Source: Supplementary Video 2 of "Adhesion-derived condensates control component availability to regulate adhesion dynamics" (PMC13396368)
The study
The authors work mainly in cultured human U2OS osteosarcoma cells. TNS1 is an adaptor protein that links integrins at cell-matrix adhesions with the actin cytoskeleton. They study bright TNS1 bodies in cells, which they call condensates, and ask what their properties are and what they do.

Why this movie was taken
It is part of the basic description of these bodies in living, untreated cells. The cells carry an inducible GFP-tagged TNS1 (green). There is one channel and one panel, a small cropped field from a confocal time-lapse; brighter green means more GFP-TNS1. Nothing else is labelled, so cell edges, nuclei and adhesions are not marked. Images were taken every 10 s for about 10 min (60 frames); the printed clock is minutes:seconds and runs from 00:00 to 09:50. Scale bar 5 µm.

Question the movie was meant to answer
How do individual GFP-TNS1 bodies behave over about ten minutes, in number, shape, size, brightness and position?

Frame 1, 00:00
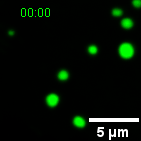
Tensin 1 normally couples the cell's grip on the matrix to its skeleton: from other work, its C-terminal PTB domain binds integrin β tails and its N-terminal region binds actin [PMC12383349], and it concentrates in elongated focal and fibrillar adhesions. In this U2OS cell, much of the visible GFP-TNS1 is instead packed into nine separate bodies about 0.6 to 1.5 µm across, most of them nearly round. That shape is what surface tension would give a liquid-like condensate, probably built from many weak contacts; in the related tensin 3, similar spheres need the disordered middle region, lack membrane and increase with expression [PMC12637021]. A still image cannot exclude a gel, a solid aggregate or protein gathered on a vesicle.

The larger bodies are brightest and evenly filled, with no hollow rim, though their centres are saturated, which could hide internal structure. The smallest is dim, perhaps because it is thin or partly out of focus. Between bodies, GFP-TNS1 is far more dilute but not absent: a faint haze fills the cytoplasm, with short adhesion-like streaks beside the dim body. The haze ends below the lower bodies at a signal-free area with another streak on its rim, so this is probably the cell's edge.

The next ten minutes test their material state and mobility: liquid bodies that touch should fuse and round up, exchange with the dilute pool could make them grow or shrink, and anchored bodies should barely move.

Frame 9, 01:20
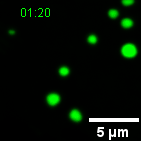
The TNS1 bodies are mobile, and part of their motion is shared. The small body beside the largest one makes little net movement for 50 s, then travels about 0.9 µm within 30 s; the lowest moves about 0.7 µm and the middle one about 0.4 µm, all three in the same direction, deeper into the cell. The top-edge body shifts nearly 1 µm sideways instead, and the dim body and the faint adhesion-like streaks stay put, so stage drift cannot explain it. Below the lowest body a second GFP-free area begins to widen, probably because the cell edge is starting to retract there, so retracting cytoplasm could carry the lowest body; the small body's sudden run more likely has a local push or pull.

The largest body is probably soft: without touching a visible neighbour, it flattens on one side and elongates around 00:40 to 00:50, then largely rounds up by 01:20. Surface tension restoring a squeezed droplet would do this, though an irregular body turning in the optical section could look similar. Two upper bodies come within about 1.2 µm, centre to centre, then separate without fusing. All nine persist, with no clear growth or shrinkage.

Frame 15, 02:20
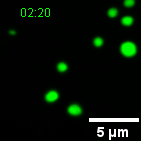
The TNS1 bodies nearest the GFP-free area are moving inward together, as expected if the cell edge is retracting and takes nearby cytoplasm with it. The edge of that area advances by nearly 1 µm, while the three lower bodies shift 0.3 to 0.55 µm in nearly the same direction, the lowest and nearest one furthest; the dim body, beside the streaks, hardly moves. The small body between the upper cluster and the middle of the field behaves differently: it barely moves for 10 s, travels about 0.8 µm in the next 20 s, then stops and turns back about 0.4 µm. This stop-and-go reversal suggests intermittent pushes or pulls, perhaps from cytoskeleton or organelles, though diffusion remains possible.

The lowest body, nearly round at 01:30, becomes oval again by 02:20, about 1.3 times longer than wide, as its long axis swings by tens of degrees to lie nearly parallel to the advancing edge; its neighbour also becomes more oval. Stress near the edge on soft bodies could do this, as could stiffer oval bodies turning. A low-viscosity droplet should round up within seconds, so lasting ovality implies slow relaxation or continuing stress. All nine persist without touching or fusing, so coalescence remains untested.

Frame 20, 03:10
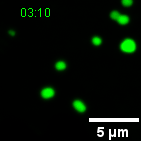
Two upper TNS1 bodies have now met, giving the first possible test of coalescence. They stay 1.4 to 1.7 µm apart, centre to centre, until 03:00, then close to about 0.9 µm within 10 s and appear joined in a two-lobed shape. The lobes remain distinct and the left one is dimmer, so this could be early fusion, adhesion without mixing, or overlap at different depths. If they are liquid and truly joined, the neck should widen and the pair round up.

The lowest body strengthens the case for softness: it becomes wedge-shaped at 02:30, then stretches into a tilted ellipse about 1.6 times longer than wide, held through 03:10. Changing outlines fit external stress on a deformable body better than rigid turning within the plane, though tilting out of it could contribute. The largest body also flattens again. Below, the GFP-free area bulges inward as a dome between the two lowest bodies. Both still move inward by 0.3 to 0.4 µm, but they part by a further 0.7 to 0.8 µm, each following its own side of the dome, so the retracting edge probably displaces them.

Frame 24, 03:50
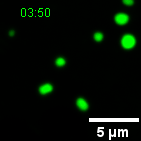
Two TNS1 bodies have now fused, the strongest evidence so far that they are liquid-like. Their notch has nearly filled by 03:20, the dim lobe's difference is gone by 03:30, and a single oval, about 1.2 times longer than wide, remains at 03:50. It is roughly as large as their combined volumes predict, so eight bodies remain in view with little apparent loss of protein. A rigid clump or passing overlap would not round up this way. Even brightness suggests mixing, but a shift into focus could contribute.

Relaxation takes tens of seconds, indicating a viscous fluid. The largest body also loses its flat side and becomes almost circular. The two lowest stay elongated, and one looks slightly waisted, so external stress or stiffer material probably holds them.

Five separate bodies shift 0.3 to 0.45 µm with a shared inward component, away from the GFP-free area, whose border keeps advancing between the two lowest. The dim body stays put near the streaks. Retraction of this part of the cell, anchored elsewhere by adhesions, would explain both.

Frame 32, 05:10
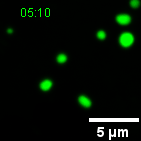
The TNS1 bodies keep being deformed and recovering, so their shapes at any moment reflect a balance between surface tension and intermittent stress from the cell. The largest turns angular at 04:00, stretches to roughly 1.3 times longer than wide around 04:40 to 04:50, then becomes nearly round by 05:10. Repeated recovery without visible contact favours a soft, liquid-like body, and sets its relaxation at roughly ten to twenty seconds, if the stress was released then.

The body waisted at 03:50 has also become less elongated, from about 1.45 to 1.2, so the suggestion that it might be stiffer now looks less likely. Its lowest neighbour instead stretches further, from about 1.4 to 1.6 times longer than wide. It lies against the border of the widening GFP-free area with its long axis nearly parallel to that border, so tension or confinement along a retracting edge probably holds it. The fused body elongates again to about 1.4, showing that coalescence does not spare it from local forces, although tilting could contribute.

All eight bodies persist without new fusion. Most move only 0.2 to 0.4 µm, mainly inward, as the border's advance slows.

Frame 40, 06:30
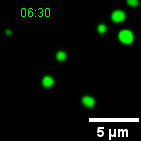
The longest-stretched TNS1 body is now relaxing, which suggests that sustained stress, rather than stiffness, had kept it elongated. This lowest body stays about 1.6 times longer than wide until around 05:40, then shortens and broadens to about 1.3 by 06:10. The confinement or pull beside the GFP-free area has probably eased, letting surface tension draw it in, although tilting could contribute. This slow recovery may follow the fading stress as much as the body's own viscosity. The fused body also rounds, from about 1.4 to 1.15.

Elsewhere stress builds: the largest body, nearly round at 05:50, becomes lopsided with a flattened side by 06:30. The lower left body develops a blunt corner, and its cross-section is now about a quarter smaller than at the start, a larger loss than in most others. Protein may be leaving it for the dilute pool, or it may be moving partly out of focus.

Five bodies shift 0.25 to 0.6 µm inward or toward the top edge, while the dim one hardly moves and the lowest slides sideways along the border, so cytoplasm is probably still retreating from it. The small upper body makes over half its move within 20 s. It nears the fused body but does not touch it; all eight persist.

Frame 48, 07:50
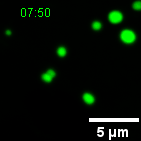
The lower left TNS1 body is probably splitting, or a second body hidden at another depth is emerging beside it. It is a single compact body about 1 µm across at 07:10, shows a faint shoulder by 07:20, and has a dimmer second lobe by 07:40. At 07:50 the centres are about 0.6 µm apart, with a notch between the lobes. The lobes become more distinct with time, opposite to the earlier fusion, and the bright part is now smaller than the original body. Total signal stays almost constant, which favours division of one body's material, because a newcomer should add signal. Surface tension resists splitting, so local pulling or squeezing would be needed; the border of the GFP-free area has now come within about 1 µm of this body, so stress near a retracting edge is a plausible source. The lobes still touch, so the count is uncertain; wider separation would support fission, while rounding up would suggest fusion.

The largest body nearly rounds by 07:10, then stretches again by 07:30 to 07:40. The three lower bodies shift inward together by 0.3 to 0.55 µm while the dim one stays put, consistent with continuing retraction.

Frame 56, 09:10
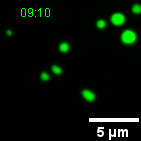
The lower left TNS1 body has divided in two, so these condensates can split as well as fuse, and nine are again in view. The lobes even out in size and brightness by 08:20, still joined by a dim bridge, which is gone by 08:30; their centres then move from about 1.1 to 1.4 µm apart by 09:10. The products' combined signal matches the parent's within a few percent, and the original body dims as its partner becomes distinct. This strengthens the case for fission over a hidden neighbour emerging, although overlap in depth remains possible.

Surface tension opposes this, so cellular force probably drove it. The right-hand product stays elongated roughly across the direction of separation and with a tilt similar to that of the lowest body, perhaps because a filament or organelle squeezed between the two halves or because both bodies feel the same stress behind the retracting border.

The lowest body stretches again along that border, from about 1.2 at 08:00 to roughly 1.6 times longer than wide, while the largest loses its slight elongation and is nearly round from 08:40, so stress remains local. The small upper body moves about 0.45 µm toward the fused body without touching it.

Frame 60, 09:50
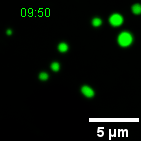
The fission product that was still elongated now rounds up, as expected if surface tension reshapes a liquid-like fragment once the splitting force fades. This right-hand product stays clearly oval until 09:30 while its long axis turns, then becomes nearly round by 09:50, though tilting could contribute. The pair sits about 1.5 µm apart, with no sign of rejoining. The lowest body remains stretched to about 1.5 times its width, still lying along the border of the GFP-free area, so stress probably persists there although the border has almost stopped advancing.

The largest body stays nearly round while drifting back about 0.4 µm. The small upper body moves a similar distance, now away from the fused body, and the top-edge one hardly moves, fitting local forces rather than attraction between bodies.

Over ten minutes, one fusion and one probable fission leave nine bodies, with no dissolution, although the lower left body had shrunk by about a quarter before it split. GFP-TNS1 therefore behaves like deformable, viscous droplets moved and strained by the cell, but internal mixing, exchange with dilute protein and function remain untested here.

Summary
Tensin 1 normally bridges integrins and actin, but here much of the visible GFP-TNS1 sits in compact bodies, probably condensates held together by many weak contacts, in cytoplasm with a faint dilute pool. They behave like viscous, deformable droplets: surface tension rounds them, while the cell intermittently moves and strains them. The largest body repeatedly flattens or stretches without visible contact and recovers (for example, stretched at 04:40 and nearly round by 05:10). Two upper bodies meet at 03:10, lose their notch by about 03:20 and form one oval by 03:50, reducing nine bodies to eight. The lower left body develops two lobes from 07:20 and separates by 08:30, restoring nine. Its right-hand product rounds by 09:50. Meanwhile a GFP-free area, probably space left by a retracting cell edge, advances about 5 µm from below. Four bodies ahead of it move 2.5 to 3.2 µm inward, and the lowest lies stretched along its border for most of the movie. The dim body, beside fixed adhesion-like streaks, stays within about 0.4 µm.

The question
The movie answers this partly. Number is clear: nine, eight after fusion (03:10 to 03:50), and nine after probable fission (07:20 to 08:30). Position is also clear: the bodies move, some in stop-and-go steps (01:20, 02:20), several together and mostly inward. Shapes change and recover, clearest in the largest body (04:00 to 05:10) and the fused pair. Most sizes change little, but the lower left body loses about a quarter of its cross-section by 06:10, through loss of protein or focus. Fusion roughly conserves volume and fission conserves signal. Brightness is weakly answered, because saturated centres and shifts in focus hide modest changes. One fusion and one probable fission in one optical section support liquid-like behaviour. Exchange is untested here, but in the study's FRAP movie (Supplementary Video 5) a bleached body regains roughly half its displayed signal within 100 s.

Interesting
1. The bodies move as the cell edge probably retracts. The GFP-free border advances fastest, at roughly 0.9 µm/min, from 01:40 to 03:40, slows, and nearly stops by 09:10, while a thin strand with a fixed streak remains behind. Retreating cytoplasm or actin flow (0.05 to 2.5 µm/min in lamella of other cells [PMC2535565]) may carry the bodies. Advance and drift: sure; retraction: likely, though a widening hole or large vacuole could look similar. Image a membrane marker and F-actin alongside, then inhibit myosin II.

2. A droplet apparently splits against surface tension once that border is about 1 µm away. Total signal is unchanged, which argues against a hidden neighbour. Cellular force could therefore limit condensate size. Fission: fairly confident; a role for retraction: a guess. Use fast volumetric imaging with actin, microtubule and organelle markers, and compare fission rates near and far from retracting edges.

3. The lowest body is often stretched, with its long axis mostly within about 15° of the border from 02:20 on, while the largest, farther away, keeps rounding. Tension or confinement along the edge may hold it, or it may wet an edge filament. Alignment: sure; cause: uncertain. Co-label actin and paxillin, and compare FRAP between elongated and round bodies.

